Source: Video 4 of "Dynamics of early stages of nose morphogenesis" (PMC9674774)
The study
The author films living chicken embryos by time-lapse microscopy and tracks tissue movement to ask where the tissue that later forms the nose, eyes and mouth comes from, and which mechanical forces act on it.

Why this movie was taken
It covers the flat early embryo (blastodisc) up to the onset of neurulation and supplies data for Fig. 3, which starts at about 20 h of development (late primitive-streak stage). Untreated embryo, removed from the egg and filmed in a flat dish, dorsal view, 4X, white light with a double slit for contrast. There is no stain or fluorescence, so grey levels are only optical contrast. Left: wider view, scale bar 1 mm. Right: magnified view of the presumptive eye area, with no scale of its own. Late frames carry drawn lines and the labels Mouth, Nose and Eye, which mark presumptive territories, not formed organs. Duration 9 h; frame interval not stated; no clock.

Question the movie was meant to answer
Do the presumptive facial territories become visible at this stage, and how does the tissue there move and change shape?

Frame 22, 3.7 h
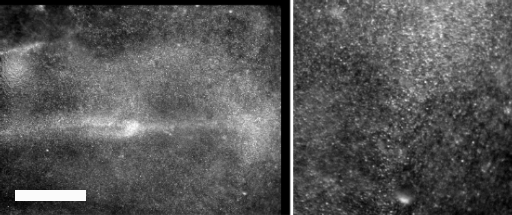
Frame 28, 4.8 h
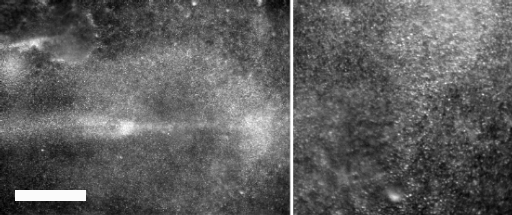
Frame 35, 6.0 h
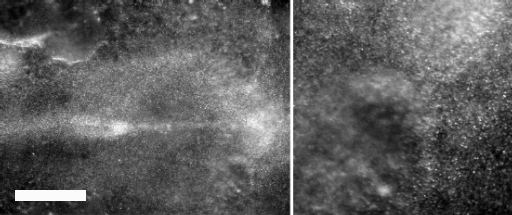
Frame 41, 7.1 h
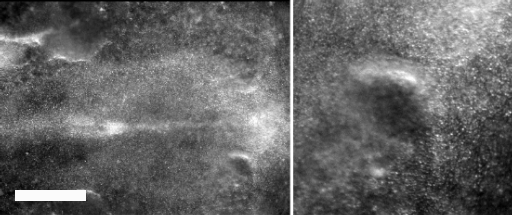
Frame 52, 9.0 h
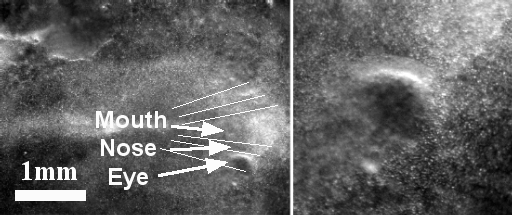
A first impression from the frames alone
The fold rim moves much more slowly than the tissue lateral to it, so tissue may be feeding into a standing fold. Seen: between about 5.8 h and the last moving view the pale rim barely shifts toward the midline, while the lateral landmark moves clearly inward. The gap between them shrinks by roughly one sixth (eye estimate), close to the 8% per hour narrowing in the notes. Inference: the rim may be a fixed hinge at which converging tissue is tucked or thickened, rather than a mark painted on moving cells. If so, the cells at the rim change with time, and calling the pocket a fate territory would confuse a place with a cell population. The alternative is that the rim belongs to a deeper, slower layer seen through the granular sheet.

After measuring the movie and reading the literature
The eye fold edge travels with its tissue
In one side of one chick embryo the bright edge of the first eye fold moves toward the midline about half as far as tissue further out, but grains on the edge travel almost with it, so the film does not support a fixed fold fed by incoming tissue, although a slow leak of a few pixels cannot be ruled out.

As the chick neural plate starts to fold, a dark pocket with a bright rim facing the midline appears where the author places the future eye. The first reader saw the rim hardly move while a landmark lateral to it came in, and asked whether the rim is a fixed hinge fed with tissue. The best tests, a dye stripe and depth scans, cannot be done on this film. What follows concerns one fold in one embryo.

Half of the observation holds. Between frames 34 and 45 the landmark travels 25 px and the rim 14-16 px. The rim is slower but not standing: it moves until frame 41, then stops in the panel. Later frames are a repeated still. The gap falls by about 10%, not one sixth. Relative to the midline the rim moves about half as far as the landmark, which something half as far out would do in any converging sheet.

Grains on the rim move nearly with it. Up to frame 41 all 8 tracers lie within 3 px of the rim's 14 px, and all 8 share its stop within 1 px. A standing rim would need about 12 px of slip, and the tracker recovers a known 2 px slip. Against this, grains move 1-3 px further than the peak and outer edge, in the direction feeding predicts, and up to about 7 px further against noisier single-column peaks. The pocket edge errs by about 6 px the other way. A slow transfer of a few pixels therefore remains possible; a standing fold does not fit.

Narrowing is concentrated at the rim and its midline flank: 43% in projection, against 4-13% in lateral segments beyond the pocket's inner part. The same material was already narrowing most before the rim was bright, 22% against 6% in its lateral neighbour. The opposite side, where the fold is faint, has a similar displacement step, about 3.1 against 3.6 px over 18 px, so this is not specific to a bright rim. Folding out of the plane is a likely cause, but thickening and apical constriction are untested.

The mouth fold of Video 3 agrees in two of four rows, differs by 6 px in one and failed in one. Video 5 could not be tracked; no other eye fold rim was tested.

The paper already plots the flow across this rim in Fig. 3c and says the domain constricts along the dorso-ventral boundary. A mouse study shows labelled cells entering neural folds, with buckling at a boundary. What is added is a quantified correction.

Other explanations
1. Standing fold fed with tissue (first reader). For: rim slower than the landmark, still in the panel at f41-45, and grains outrun it by 1-3 px. Against: grains beside it slow and stop too; the slip is well short of about 12 px. About 8% as the main cause. Slow transfer of a few px across the rim is not excluded; the refuting condition ('exactly the rim's speed') is met only within that error.

2. Rim is a deeper, slower layer seen through the granular sheet. Against: fine and coarse texture move alike at y=76 (-1.7 to -1.8 and -1.3 to -1.9 px/frame), and the control separates two layers. For: blurred grains over the rim, and the small grain excess. About 12%.

3. Plain linear convergence toward the midline. For: the rim-to-landmark ratio of about 0.5 is near the ratio of midline distances, about 0.45 (inference). Against: displacement is concentrated near the rim, not linear. It shows why a slower rim alone proves nothing.

4. Drift, focus or display. Drift cannot create relative motion; sharpening can explain part of the pocket-edge motion; stillness after f45 is a freeze.

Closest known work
Nearest: PMC9674774 (source, opened): same embryo and pocket; plots the flow and states constriction and buckling at the boundary. Left as new: only the rim-against-granule comparison and the local shortening profile.

PMC4528075 (opened): mouse spinal neural folds; vital dye shows neuroepithelial cells translocating ventral-to-dorsal into the fold, with buckling proposed at a packing boundary. Same: gathering and bending near the neural plate edge. Differs: mouse spine, labelled cells, entry from the medial side, and cells do change domain, which shows that feeding a fold is biologically possible.

PMC5826324 (opened): review; the eye field resists the convergence of the rest of the plate; the position of the first fold in mammals is unsettled. No rim measurement.

PMC10733383 (not opened; abstract): Xenopus neural plate folding with apically constricted cells, especially at hinges.

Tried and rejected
Median velocity grid: suggested grains outrun the rim strongly; medians hide the stop after f41, so cumulative tracers were used, but a 1-3 px excess remains and is reported. Ridge maxima by single column: unstable at f32-35; they give a smaller rim motion, reported as counter-evidence. Midline tracking at y about 135-150: wrong row; the midline lies at y about 125, redone in a check. My earlier statement that the opposite side shows no step: withdrawn on rereading a check. Video 5 edges: low correlation. Video 3 row y=360: ridge jumped.

